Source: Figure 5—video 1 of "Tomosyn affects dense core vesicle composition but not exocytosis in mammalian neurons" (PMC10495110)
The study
The authors delete both tomosyn genes (Stxbp5 and Stxbp5l) in cultured hippocampal neurons from newborn mice, using Cre recombinase, and study dense core vesicles, which carry neuropeptides, and their cargo.

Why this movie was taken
It is an example of the RUSH assay, which follows one synchronized batch of cargo in living neurons. The cargo is neuropeptide Y fused to EGFP and a streptavidin-binding peptide (shown in grey). It is held in the endoplasmic reticulum by a streptavidin-KDEL hook until biotin (40 µM) frees it. Left panel: WT (probably the paper's control, floxed neurons with inactive ΔCre; the label says only WT). Right panel: DKO, lacking both tomosyns. One neuron each, confocal, 488 nm laser, about 10 days in culture, 37 °C. One image every 5 min for 115 min after biotin addition; the printed clock is hours:minutes, and each image is repeated for several video frames. Scale bar 10 µm.

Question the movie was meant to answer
After biotin is added, where in the neuron is the cargo over time, and does this look the same or different in WT and DKO neurons?

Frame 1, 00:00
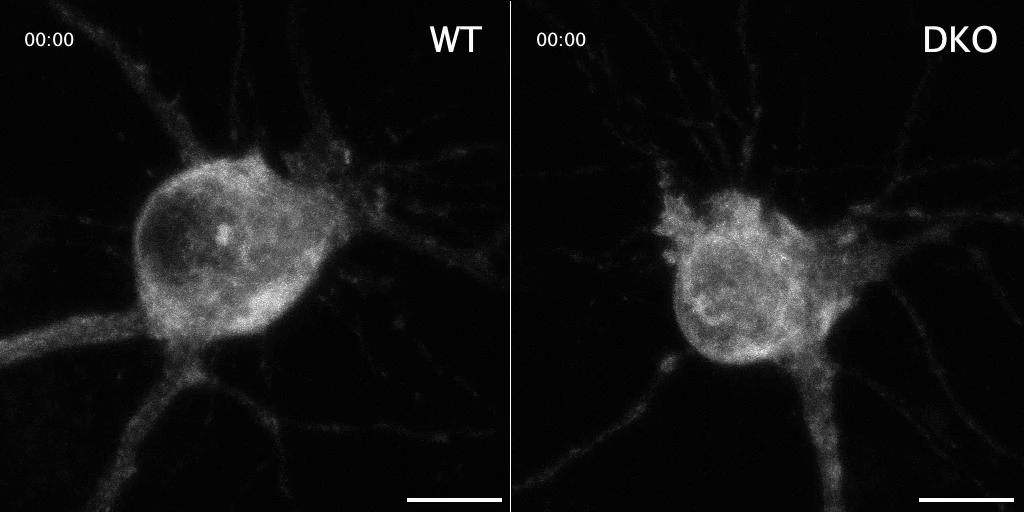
Both neurons still hold their neuropeptide Y in the endoplasmic reticulum (ER), the starting point of the secretory route. The NPY-EGFP signal spreads as a fine, continuous haze through the soma and into the thick proximal dendrites, with fainter signal in thin neurites, as expected for an ER that extends throughout a neuron. In the DKO cell it outlines a rounded area that is probably the nucleus, whose envelope is continuous with the ER. Neither soma shows a dominant compact, Golgi-like mass. The small bright patch in the WT cell and the curved streak in the DKO cell could be ER folds around or into the nucleus, or a little cargo that has escaped the hook; one image cannot tell.

Normally, neuropeptides leave the ER in COPII carriers, cross the Golgi and are packed at the trans-Golgi network into dense core vesicles, which motors carry into axons and dendrites. Here the streptavidin-KDEL hook blocks the first step, and biotin will compete the cargo off it, sending one batch forward together. Tomosyns carry a SNARE-like domain that binds syntaxin and SNAP25 and are best known for restraining vesicle fusion. The assay asks whether losing them also alters cargo export from the ER, passage through the Golgi or departure from it. At this starting point, the cargo is similarly distributed in both cells.

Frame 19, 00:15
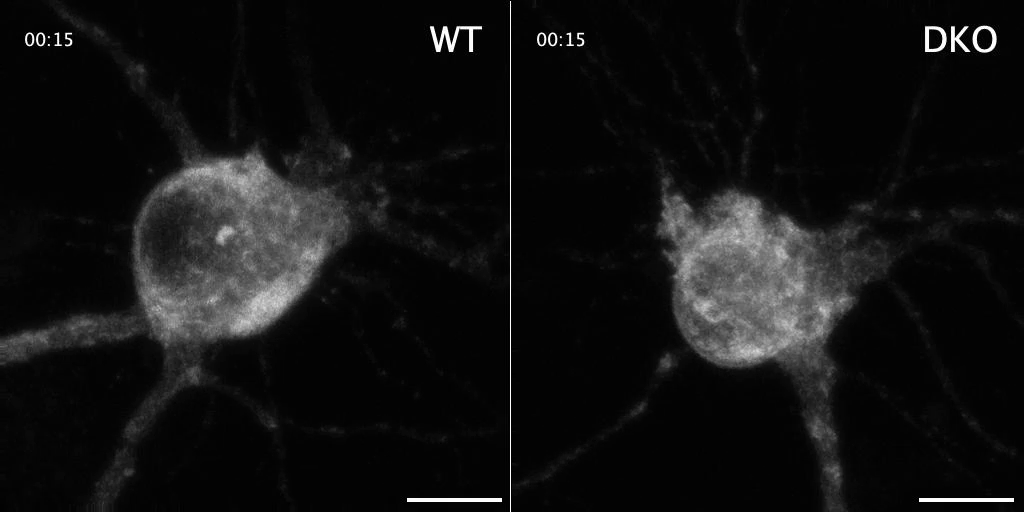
Neither neuron has begun a visible export of neuropeptide Y 15 minutes after biotin: it is still in the ER, with the haze filling the soma and proximal dendrites at its starting brightness, and no compact Golgi-like mass has formed. In PC12 cells, NPY released with the same kind of hook had reached the Golgi by 20 minutes (PMC13546849), and in younger cultured neurons it did so within minutes (PMC6109172). Export here may therefore be late, perhaps because biotin must first reach and occupy the hook, or because COPII loading takes time in so extensive an ER.

The haze is also no patchier than at the start in either soma. The mottling in the DKO soma and thick dendrite was there before, partly hidden by the noise of the first image, so it gives no sign of cargo gathering at ER exit sites. The WT patch and DKO streak stay in place with only small changes in shape, which favours stable ER or nuclear-envelope folds over moving carriers. Total signal is steady, so cargo is neither lost nor noticeably bleached. Neither genotype is ahead.

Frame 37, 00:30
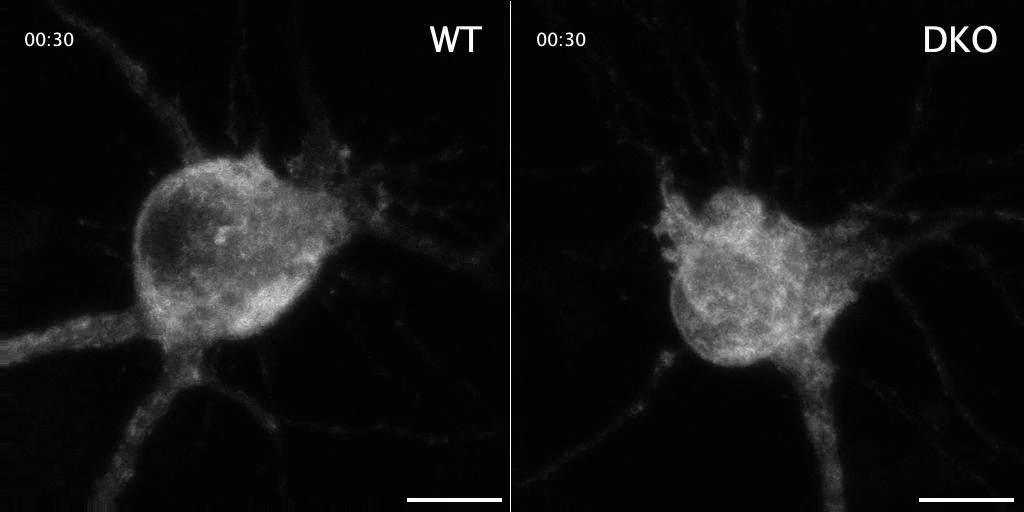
Thirty minutes after biotin, most of the neuropeptide Y still sits in the ER of both neurons. The haze fills each soma and the thick dendrites at essentially its starting brightness, and in DKO it still outlines the probable nucleus. No compact Golgi-like mass or clear set of separate puncta has appeared. A small fraction may already be moving through the Golgi, but it would be hard to see against so much ER signal.

The fine pattern of the haze drifts from image to image, as a living ER network does, and in DKO it is now smoother in the soma. The DKO streak has blended into its surroundings and the WT patch has dimmed and stretched, which could reflect ER remodelling or a slight focus change. Thin neurites are a little fainter in both cells, by roughly 10–20%, while the somas are not. Bleaching would dim both, so a focus shift is more likely; a little cargo drawing back along the ER cannot be excluded. With both genotypes still at the ER stage, this pair gives no sign yet that tomosyn loss changes export.

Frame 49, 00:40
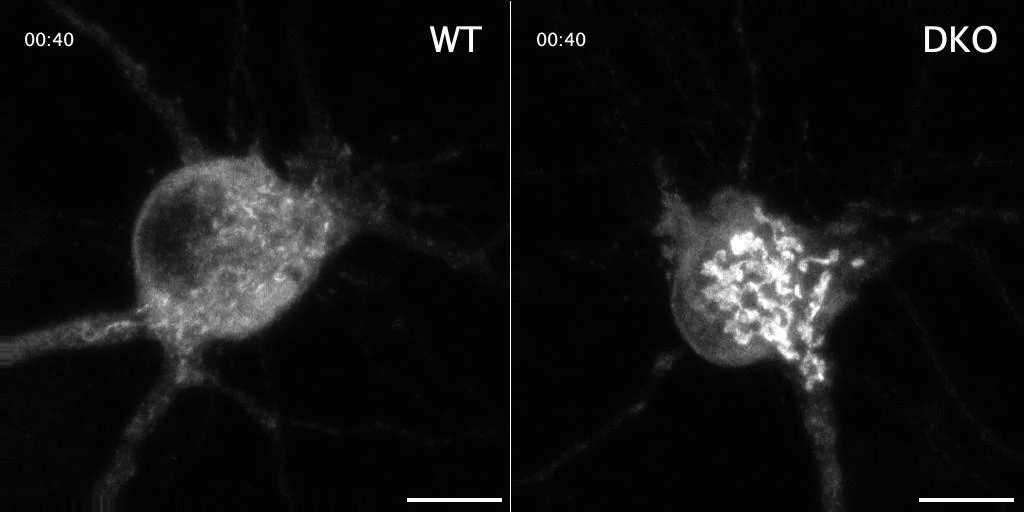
Both neurons have now begun moving neuropeptide Y from the ER into the Golgi, with the DKO cell ahead. In DKO, cargo already marks short ribbons by 00:35. By 00:40 these form a bright, connected network beside and over the probable nucleus, reaching into the base of the thick dendrite, while the haze around them has dropped by about a third. That paired change fits cargo from a widespread ER concentrating in the Golgi. WT still looks ER-like at 00:35; at 00:40 thin threads appear in the soma away from its dark nuclear area and in dendrite bases, probably the Golgi starting to fill, against substantial remaining haze (still more than four fifths of its starting level).

Export therefore starts abruptly after a long lag, perhaps because biotin must first occupy enough streptavidin sites. The DKO lead could reflect tomosyn loss, but also different hook levels or biotin entry, so one cell each cannot decide. No clear wave of post-Golgi puncta has entered the neurites.

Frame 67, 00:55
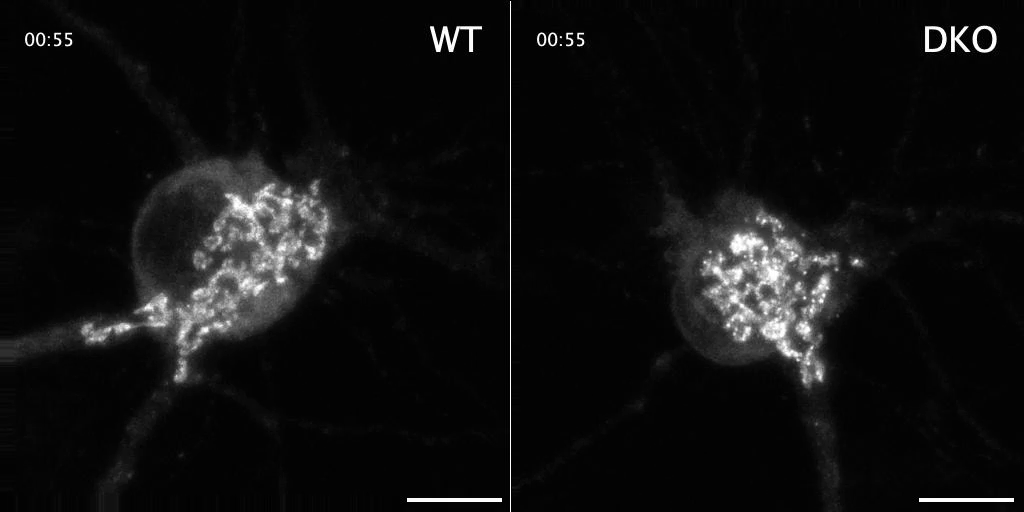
The WT neuron is now filling its Golgi with neuropeptide Y while its ER keeps emptying, and cargo in the DKO neuron seems to be entering the next step, packing at the trans-Golgi network. The WT threads seen at 00:40 become distinct ribbons by 00:45 and thick, bright ones by 00:50, running beside the nucleus and into two dendrite bases. The ribbons change little from 00:50 to 00:55, but the haze still falls: it is down to about half its starting level in WT and just over a third in DKO. So the Golgi brightens within 10–15 minutes, whereas the ER drains more slowly, and in WT roughly half of the visible signal is still ER-like. Steady ribbons beside a draining ER suggest that the Golgi is losing signal, through departure or acidification, about as fast as cargo arrives.

The DKO ribbons, smooth until 00:45, turn grainy by 00:50 and carry bright beads by 00:55. This probably reflects cargo condensing into forming dense core vesicles, although Golgi fragmentation could look similar. WT ribbons are only slightly grainy, so WT appears to follow the same route about 5–10 minutes later, a lag that could be ordinary cell-to-cell variation. Neither cell yet sends a clear wave of puncta down its neurites.

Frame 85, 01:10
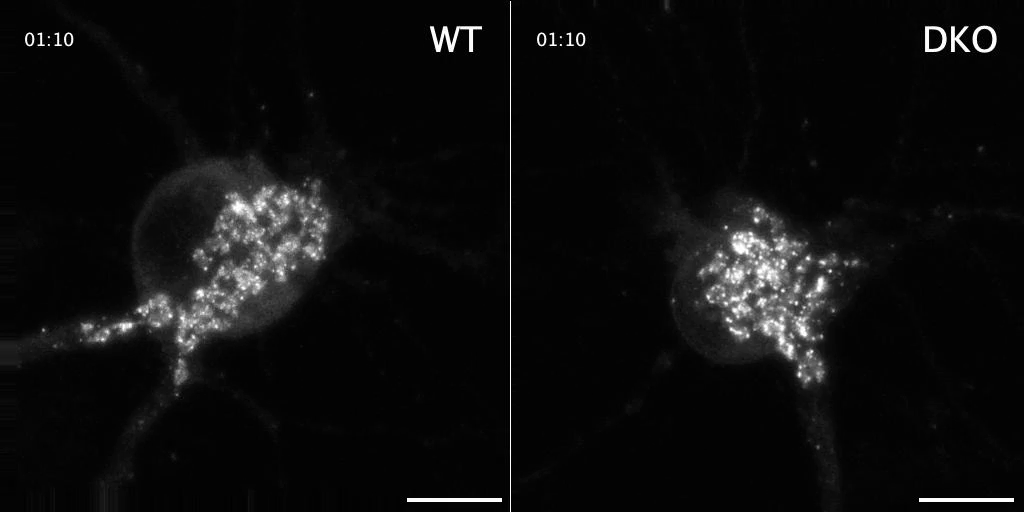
Both neurons are now packing neuropeptide Y into discrete carriers, and the first of these appear to be leaving the Golgi. The WT ribbons are grainy at 01:00, beaded by 01:05 and studded with bright points by 01:10, repeating what DKO did about 10 minutes earlier. The beads form along ribbons that largely keep their layout, and they do so in both genotypes. This favours cargo condensing into forming dense core vesicles at the trans-Golgi network over Golgi breakdown or a defect specific to DKO. In other neurons, too, NPY gathers in sub-areas of the Golgi (PMC6109172).

In DKO, a few separate puncta lie around the Golgi from 01:00 and more clearly in the thick dendrite by 01:05; in WT, similar puncta appear in the dendrites and a few thin neurites by 01:10. They are probably new dense core vesicles carried by motors, but images 5 minutes apart cannot track one. The ER is still draining, to about a third of its starting haze in WT and a quarter in DKO, so late cargo keeps entering the Golgi while the first is packed. Budding therefore proceeds without tomosyns, and the modest DKO lead seems inherited from earlier export.

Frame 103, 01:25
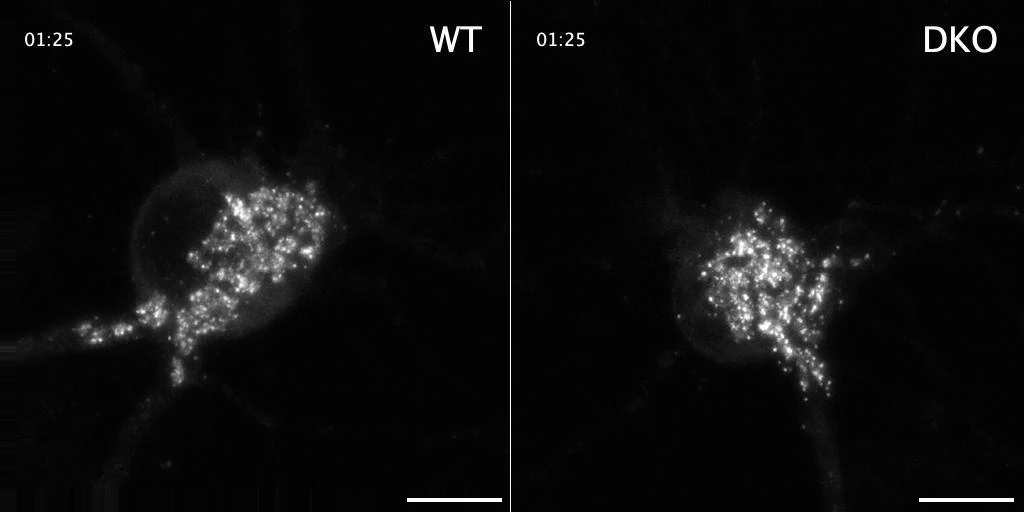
Both neurons keep condensing neuropeptide Y into discrete packets, but the largest share of the visible cargo stays at the Golgi, so packing and departure are slower than the Golgi's filling. In WT, the beads sharpen while the ribbons keep their layout beside the nucleus and in the dendrite bases, and a few separate puncta lie around them. In DKO, the change goes further: by 01:20–01:25 the compact Golgi outpost at the base of the thick dendrite has loosened into a string of separate puncta, and the ribbon pattern in the soma is harder to trace. This probably reflects immature dense core vesicles budding, though some Golgi rearrangement could contribute.

Puncta come and go in the neurites of both cells without accumulating. New vesicles may leave in small numbers and move on between images, or out of focus. The ER haze drops by about another fifth in each cell, yet the Golgi gets no brighter and the total signal falls by some 15%. That total held steady while the cargo sat in the ER, so bleaching is unlikely to be the main cause. Departure, secretion or acidification of forming vesicles, which dims EGFP, fits better. DKO still seems somewhat ahead, with no sign that tomosyn loss blocks Golgi exit.

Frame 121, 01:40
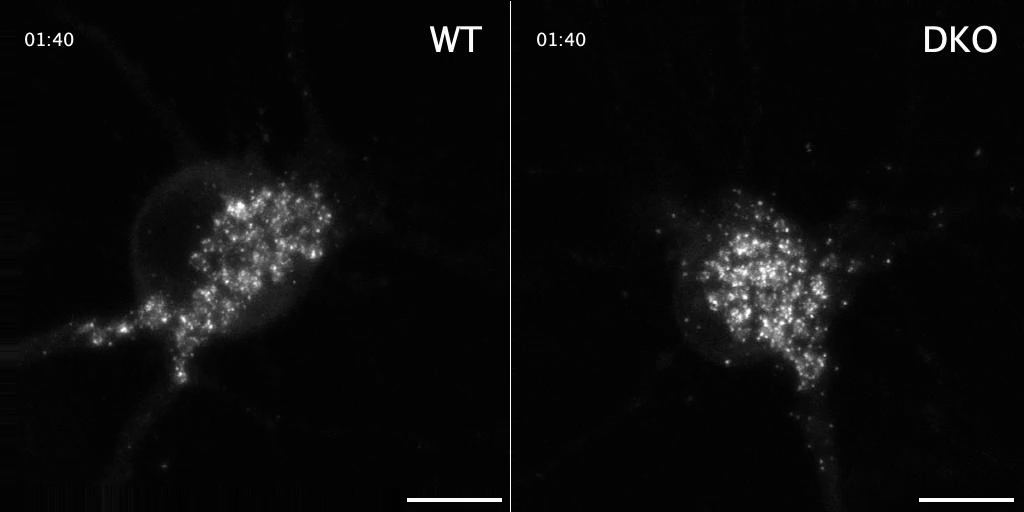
Both neurons are still releasing neuropeptide Y carriers from the Golgi, and in the DKO cell more of them are now visible. From 01:30, separate puncta lie along its thick dendrite, where there were only two or three at 01:25, and by 01:40 about ten dot it and more are scattered around the Golgi and at the soma edge. They are probably new dense core vesicles on their way out by motor transport. In WT, a few puncta surround the Golgi and dot thin neurites, but most cargo stays in beaded clusters that keep their layout beside the nucleus and in the dendrite bases.

The DKO outpost at the dendrite base, a loose string at 01:25, is a compact cluster again at 01:40, so a shifting Golgi fits better than its dispersal. The Golgi signal weakens in both cells, by nearly a fifth in WT and about a tenth in DKO. Cargo departure probably contributes, as does acidification of maturing vesicles: neutralizing acidic organelles brightens EGFP 2–3-fold (PMC4474633). Bleaching was negligible while the cargo sat in the ER, so it is a weaker explanation. Golgi exit clearly continues without tomosyns; whether the DKO cell exports more, or is simply ahead, remains open.

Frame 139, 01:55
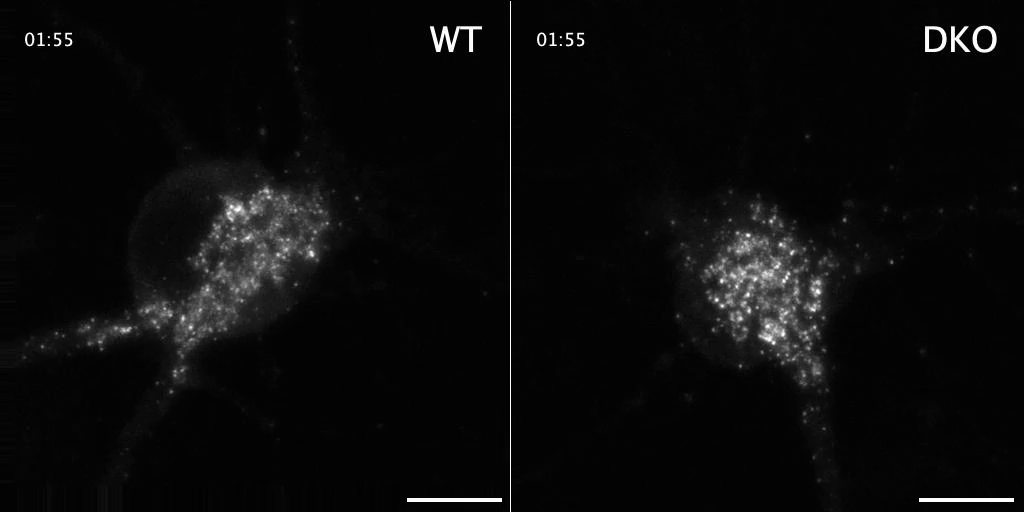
Both neurons are still sending neuropeptide Y out of the Golgi, and WT is now catching up. By 01:50 separate puncta reach farther along the WT side dendrite, and by 01:55 they also dot a thin neurite and the soma edge, while the Golgi clusters look finer and less bright. This fits new dense core vesicles budding and being carried away by motors, with acidification probably adding to the dimming.

In DKO, puncta keep appearing around the Golgi and in the thick dendrite but do not build up, as expected if departures are balanced by onward transport, fusion or loss from focus. The outpost at its base stretches and becomes compact again, so the Golgi there is mobile.

Nearly two hours after biotin, the largest share of the visible cargo remains in the Golgi region in both cells. Yet each cell now shows less than half of its starting fluorescence, because the ER haze has drained without matching gains elsewhere. The missing cargo may have left the field, been secreted or been dimmed in acidic vesicles. The equal loss and the WT catch-up favour a timing difference over greater DKO export, although DKO still shows somewhat more separate puncta. Without tomosyns, this neuron still completes the same route: ER, Golgi, then puncta in neurites. One cell each cannot show whether the modest DKO lead is a genotype effect.

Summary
Neuropeptides enter the ER, pass through the Golgi and are packed into dense core vesicles that motors carry into neurites. The hook held NPY-EGFP at the first step, and biotin released it as one batch. Until about 00:30, both neurons kept the cargo in an ER-like haze through the soma and dendrites. It then entered Golgi ribbons beside the nucleus and in dendrite bases: from 00:35 in DKO and 00:40 in WT. The ribbons filled within about 10–15 minutes, but the ER drained more slowly: its haze halved by about 00:45 in DKO and 00:55 in WT and kept falling past 01:25. The ribbons became beaded, by 00:55 in DKO and 01:05 in WT, probably as cargo condensed into forming dense core vesicles. Separate puncta, probably departing vesicles, appeared from about 01:00 in DKO and 01:10 in WT and reached farther into neurites by 01:55. The largest share of the visible cargo still lay in the Golgi region at the end, although each cell had lost more than half of its fluorescence.

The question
The movie answers the question partly. It shows clearly where the cargo goes: ER (00:00–00:30), Golgi ribbons (00:40–00:55), beaded Golgi (01:05–01:25), then more puncta around the Golgi and in neurites (01:30–01:55). Both neurons follow this order, so tomosyns are not required for any of these steps to occur in this cell. DKO ran about 5–10 minutes ahead from 00:35, but the gap narrowed by 01:55, when both cells kept about 45% of their starting signal. One neuron each cannot separate a modest genotype effect from ordinary variation in hook level or biotin entry. Without Golgi or vesicle markers, compartments are inferred from shape, and this movie does not measure fusion or final vesicle content.

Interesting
First, export has a long lag, an abrupt start and then a gradual drain of the ER (from 00:30 on). In younger neurons, a similar NPY cargo reached the Golgi within minutes of biotin (PMC6109172), so the lag may come from biotin reaching and occupying the hook, or ER exit may be limiting. I am confident of the timing, not the cause. Varying biotin and hook levels, with an ER exit site marker such as Sec31, would test this.

Second, Golgi-like ribbons in dendrite bases fill alongside those in the soma (00:40 to 00:55), and later carry beads too. They could be extensions of the somatic Golgi, which reaches into the primary dendrite of rodent neurons, or outposts, which often lie close by (PMC7726432). Golgi identity is likely; their connection is unknown. GM130 and TGN38 labelling, plus photobleaching the somatic Golgi, would distinguish these.

Third, cargo becomes beaded while the ribbons largely keep their layout (00:50 to 01:25), and total fluorescence, steady until about 00:40–00:45, then falls by more than half. Beading suggests that cargo condenses before release; I am moderately sure, since Golgi fragmentation can look similar. The early steadiness argues against bleaching as the main cause of the loss, unless new synthesis masked it, and leaves acidification, secretion or departure from view. Faster super-resolution imaging with chromogranin and Golgi markers would test the beading; a pH-insensitive tag would separate acidification from departure.

